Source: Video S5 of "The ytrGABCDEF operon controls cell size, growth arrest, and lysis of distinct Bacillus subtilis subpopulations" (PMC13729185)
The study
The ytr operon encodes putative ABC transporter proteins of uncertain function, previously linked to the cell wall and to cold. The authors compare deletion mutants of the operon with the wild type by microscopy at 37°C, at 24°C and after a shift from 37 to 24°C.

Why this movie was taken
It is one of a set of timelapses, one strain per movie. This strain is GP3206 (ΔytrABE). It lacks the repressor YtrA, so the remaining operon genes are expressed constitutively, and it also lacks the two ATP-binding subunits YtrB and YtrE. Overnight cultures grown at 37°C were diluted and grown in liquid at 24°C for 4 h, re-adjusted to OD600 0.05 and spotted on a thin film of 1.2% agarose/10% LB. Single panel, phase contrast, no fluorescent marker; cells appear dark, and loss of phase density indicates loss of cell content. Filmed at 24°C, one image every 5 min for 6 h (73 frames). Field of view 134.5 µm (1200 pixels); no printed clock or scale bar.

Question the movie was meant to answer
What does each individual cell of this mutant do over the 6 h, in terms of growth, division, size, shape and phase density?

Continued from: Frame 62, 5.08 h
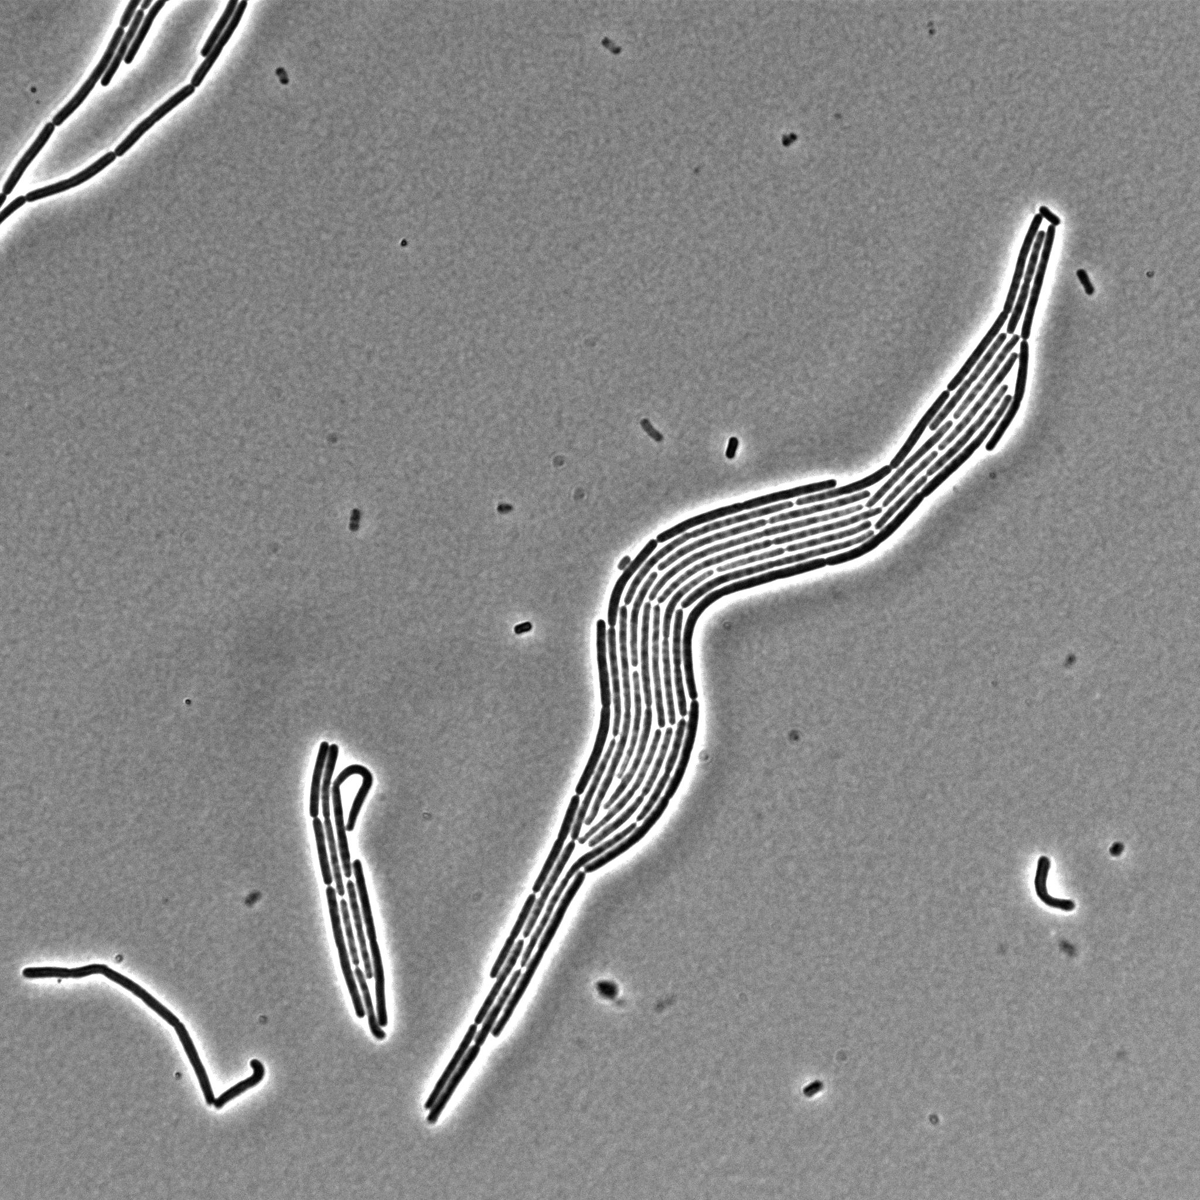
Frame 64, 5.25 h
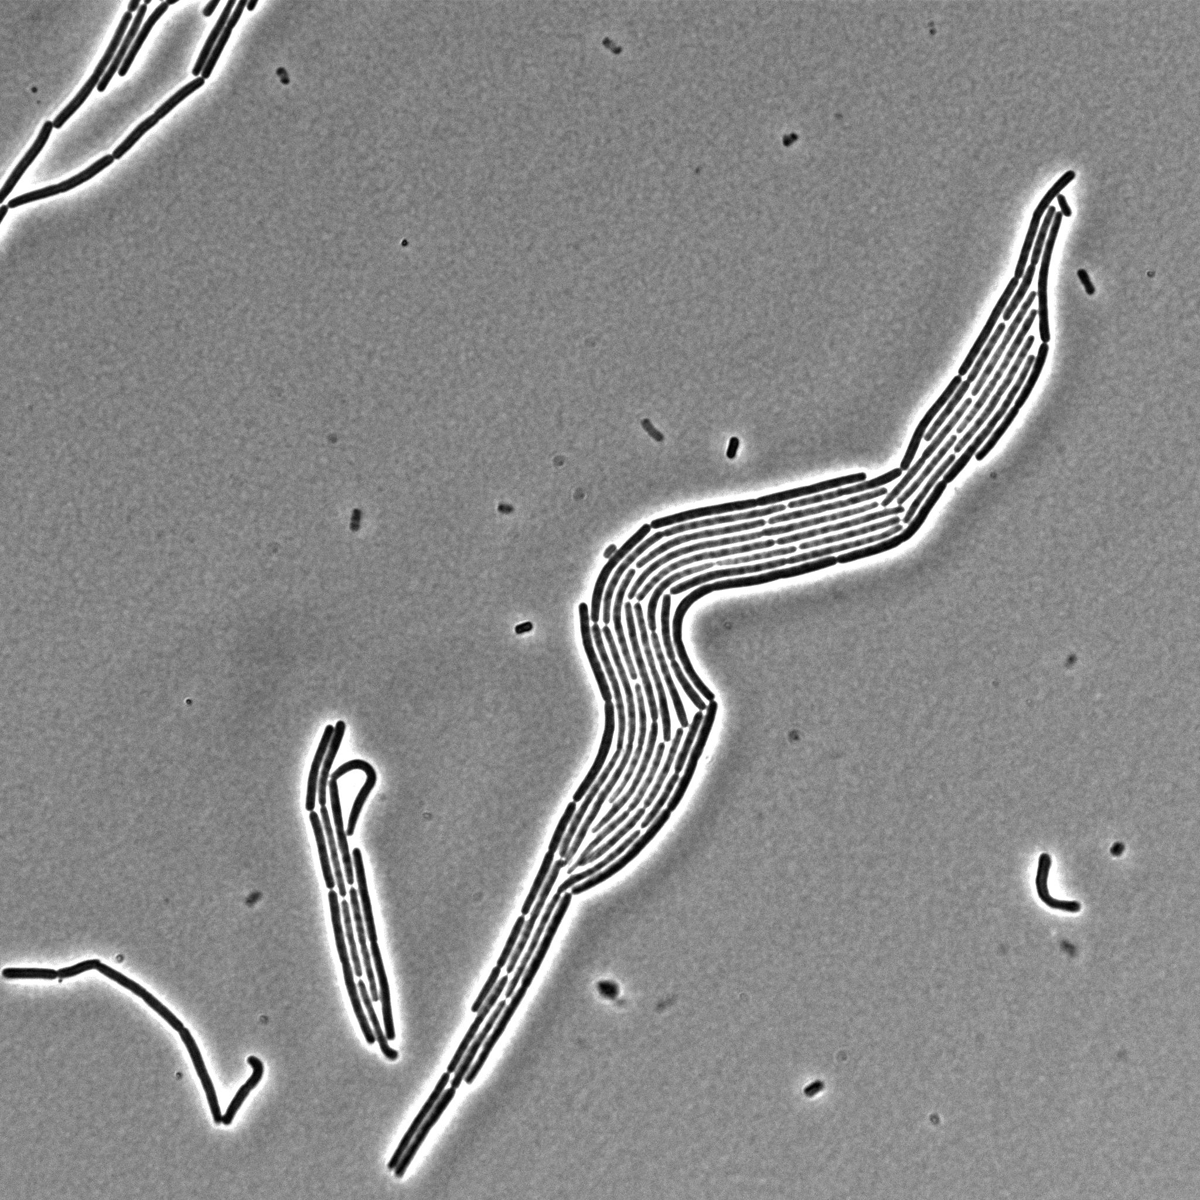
The main lineage keeps both extending and buckling: its tips move from about 123 to 135 µm apart in 10 min, roughly 7 µm at the lower end and 5 µm at the upper, while compression folds its weak points. On the inner flank of the lower bend, an outer junction is pushed out into a sharp corner, and the cells beside it splay apart. The two partners still meet there, so this is probably a hinging septum not yet parted. At the upper shoulder, advancing inner files fill the gap under the bowed, freed cell.

At the upper tip, a growing cell slips past the dormant rod that lay across it and extends several micrometres beyond. The rod turns aside, still short and dense.

The late-waking chain grows from 36 to about 42 µm, still doubling in under 50 min. Its hook-side corner is now a V with apparently distinct poles, strongly favouring a splitting septum, and another notch appears near its far end. The pale rod is still pushed along. No growing cell visibly lyses.

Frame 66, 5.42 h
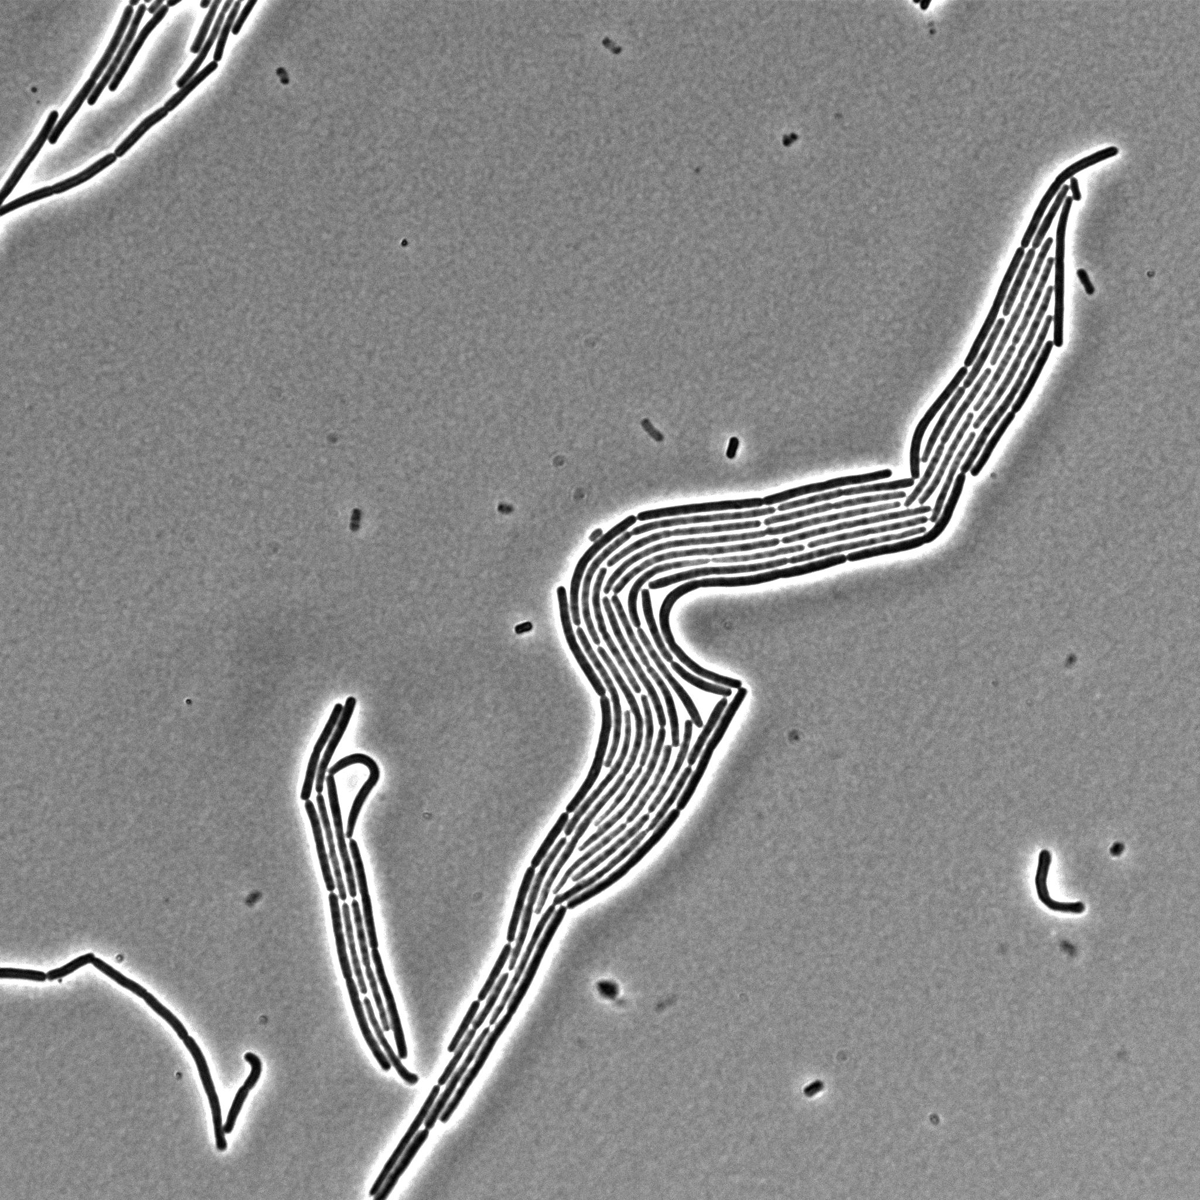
The growing cells are now parting at several septa at once. The late-waking chain splits at its V: by 5.42 h the long arm's pole extends about 2 µm past the hook's pole, its first clear separation. This confirms the septum there, and division in this late-growing cell follows elongation as in the main lineage. In the upper-left chains, two further junctions give way, leaving overlapping poles.

The main lineage keeps elongating, its tips at least 143 µm apart (from 135 µm), a minimum because the lower end reaches the frame edge. The inner-flank corner is driven out another 3–4 µm and sharpens, opening a gap behind it. Its partners still meet, so that septum resists more bending than several others did, probably because its wall is less thinned.

The hooked group, whose cells now lie side by side, stretches from about 38 to 43 µm end to end and nearly touches the main lineage; its loop persists. The dormant rod at the upper tip is carried without growing, the pale rod stays pale, and no growing cell visibly lyses.

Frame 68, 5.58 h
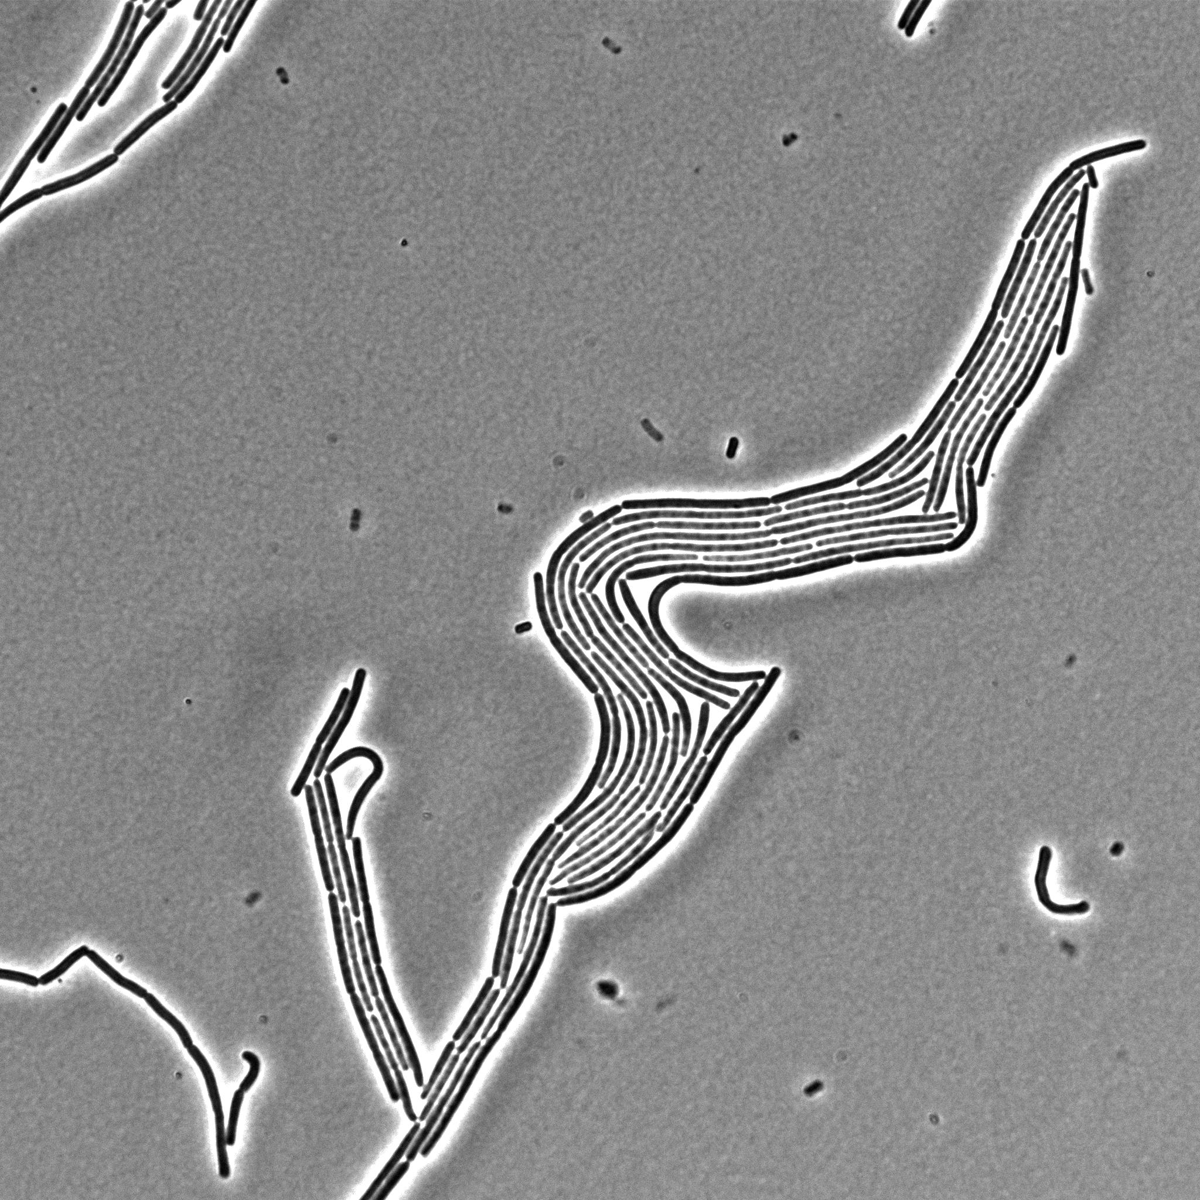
The cells at the inner-flank corner now part, so that septum's resistance was only temporary. Its tip is pushed out another 4–5 µm, and by 5.58 h the lower cell's pole projects about 1 µm past its partner's end. Continued elongation probably broke a link already thinned by autolysins. On the hollow side of the upper shoulder, another end-to-end contact gives way by 5.50 h: a cell there that had bowed outward springs straight, and the file below rides up outside it. On the opposite, convex side the shoulder folds more sharply and files splay apart.

The hooked group's end-to-end span grows from about 43 to 50 µm and it meets the main lineage by 5.50 h; its loop persists. The late-waking chain's overlap grows to over 3 µm, and its short arm now has a notch, perhaps the next septum.

A dormant rod beside the upper arm, dense at 5.42 h, turns pale between 5.50 and 5.67 h as growing cells come alongside. Leakage is possible, but so is halo overlap, although the tip's dormant rod stays dark in the same position. No growing cell visibly lyses.

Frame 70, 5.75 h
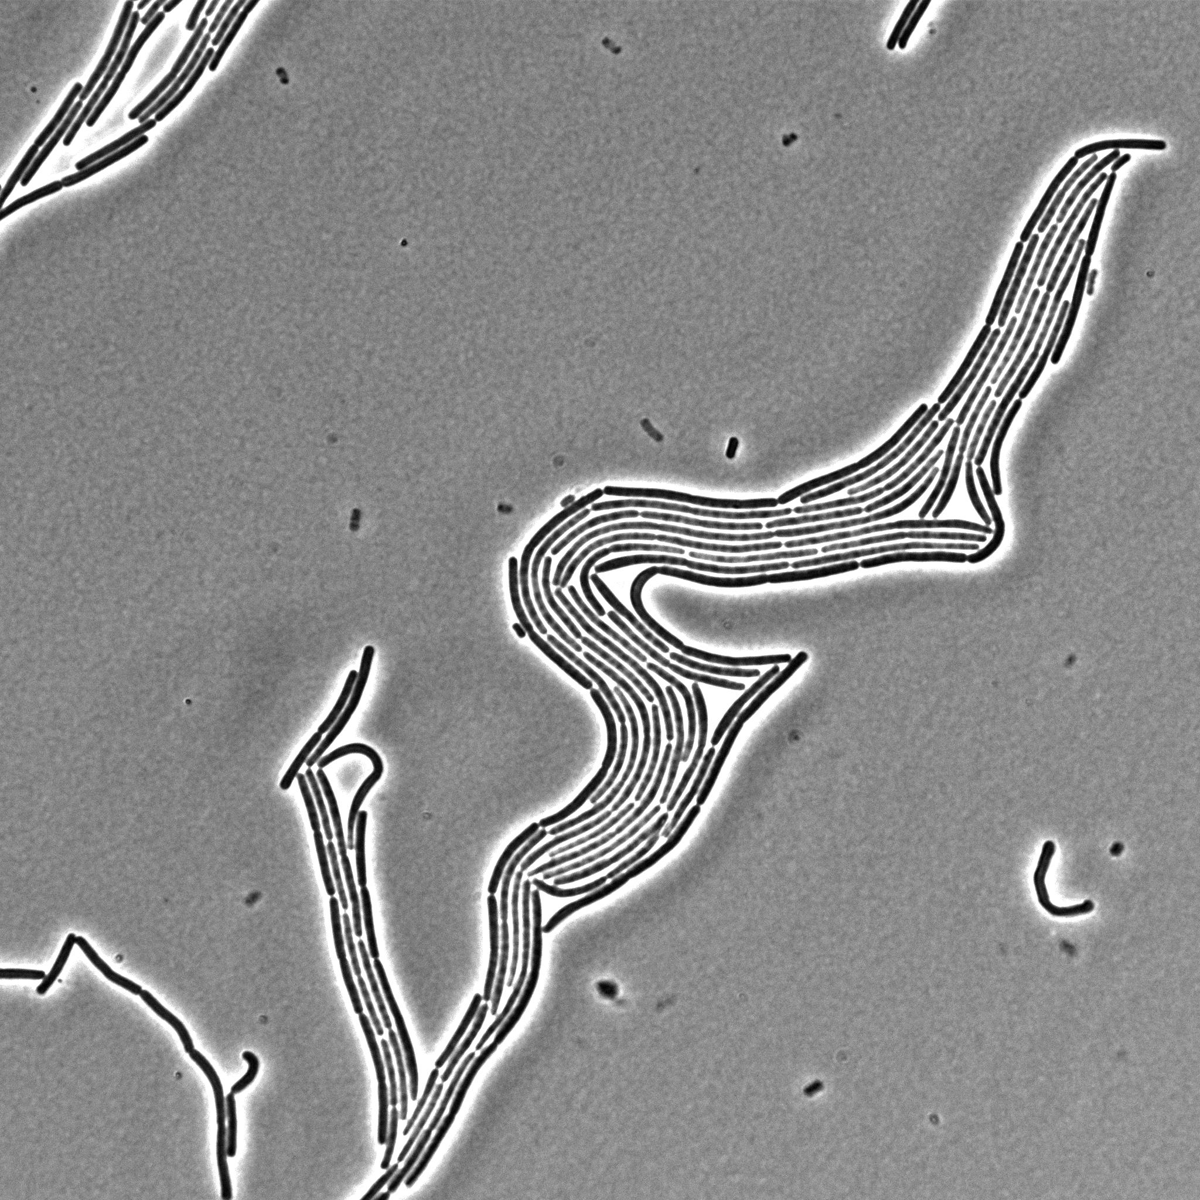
The growing cells turn continued elongation into another round of septal breaks. On the lower outer flank of the main lineage, a cell's pole comes free by 5.67 h and projects about 4 µm past its former junction by 5.75 h, sliding outside the adjoining file. The parted inner-flank corner and the upper shoulder are each driven out roughly 3 µm. Gaps open behind both, as compressed files splay rather than remaining packed. The innermost cell at the main bend looks slightly thicker where it curves most, which could be real strain on its wall, tilt or uneven halo.

The hooked group's end-to-end span grows from about 50 to 57 µm, and the cell at the loop's base slips past its neighbour, probably through a split septum; the loop itself persists. The late-waking chain parts at its far-end corner, where one pole now projects past its partner, and the short arm bends sharply at its notch, supporting a septum there. An upper-left junction also yields, leaving cells overlapping.

The main bend reaches and rotates a dormant rod that stays dense, so contact alone does not make such rods pale. No growing cell lyses.

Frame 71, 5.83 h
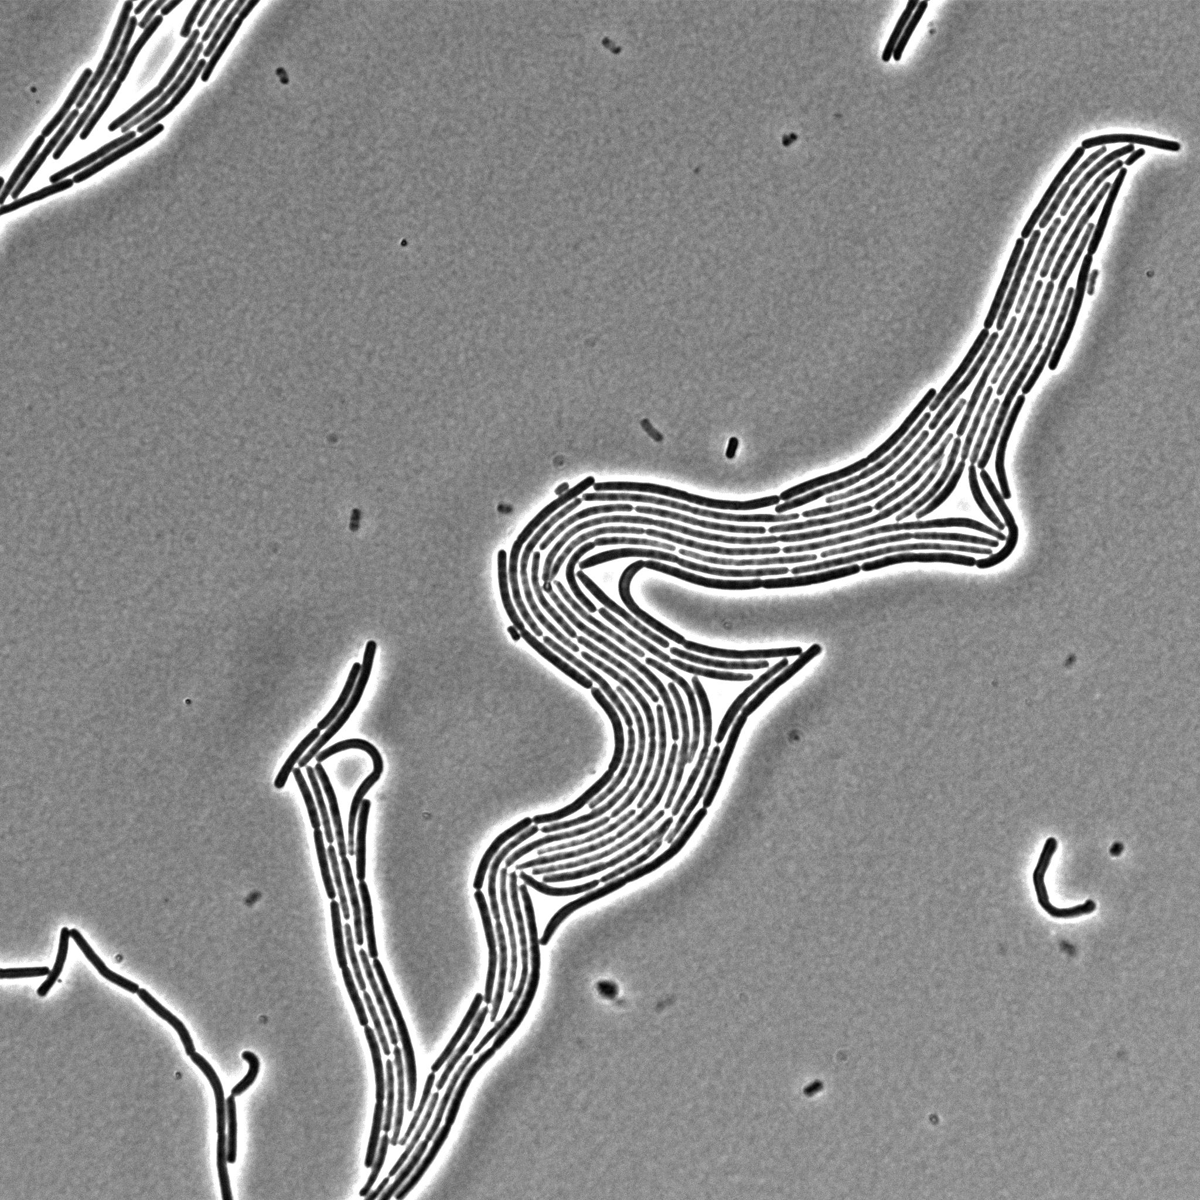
The growing cells keep elongating under compression, so the lineage both extends and opens further junctions. At the outer crest of the main bend, the arc cell and its partner were end to end at 5.75 h; now the arc cell's pole projects just under 1 µm outside, an early parting like those seen before. The inner-flank corner, upper shoulder and upper tip each advance about 1.5–2 µm, while the pole freed on the lower flank curves outward. Inside the bend, one converging pole ends in a small dark ring, perhaps tilted out of the plane by pressure.

In the late-waking chain, the sharp corner next to the far-end break now shows two distinct poles, suggesting another splitting septum. The hooked group's lower end slides about 2 µm along the main lineage; its loop persists.

The bent rod on the right is about 13 µm long and dense, having grown continuously and ever faster from a rod under 3 µm. The bend pushes its dormant rods along without visible growth, one dense and one pale. No growing cell lyses.

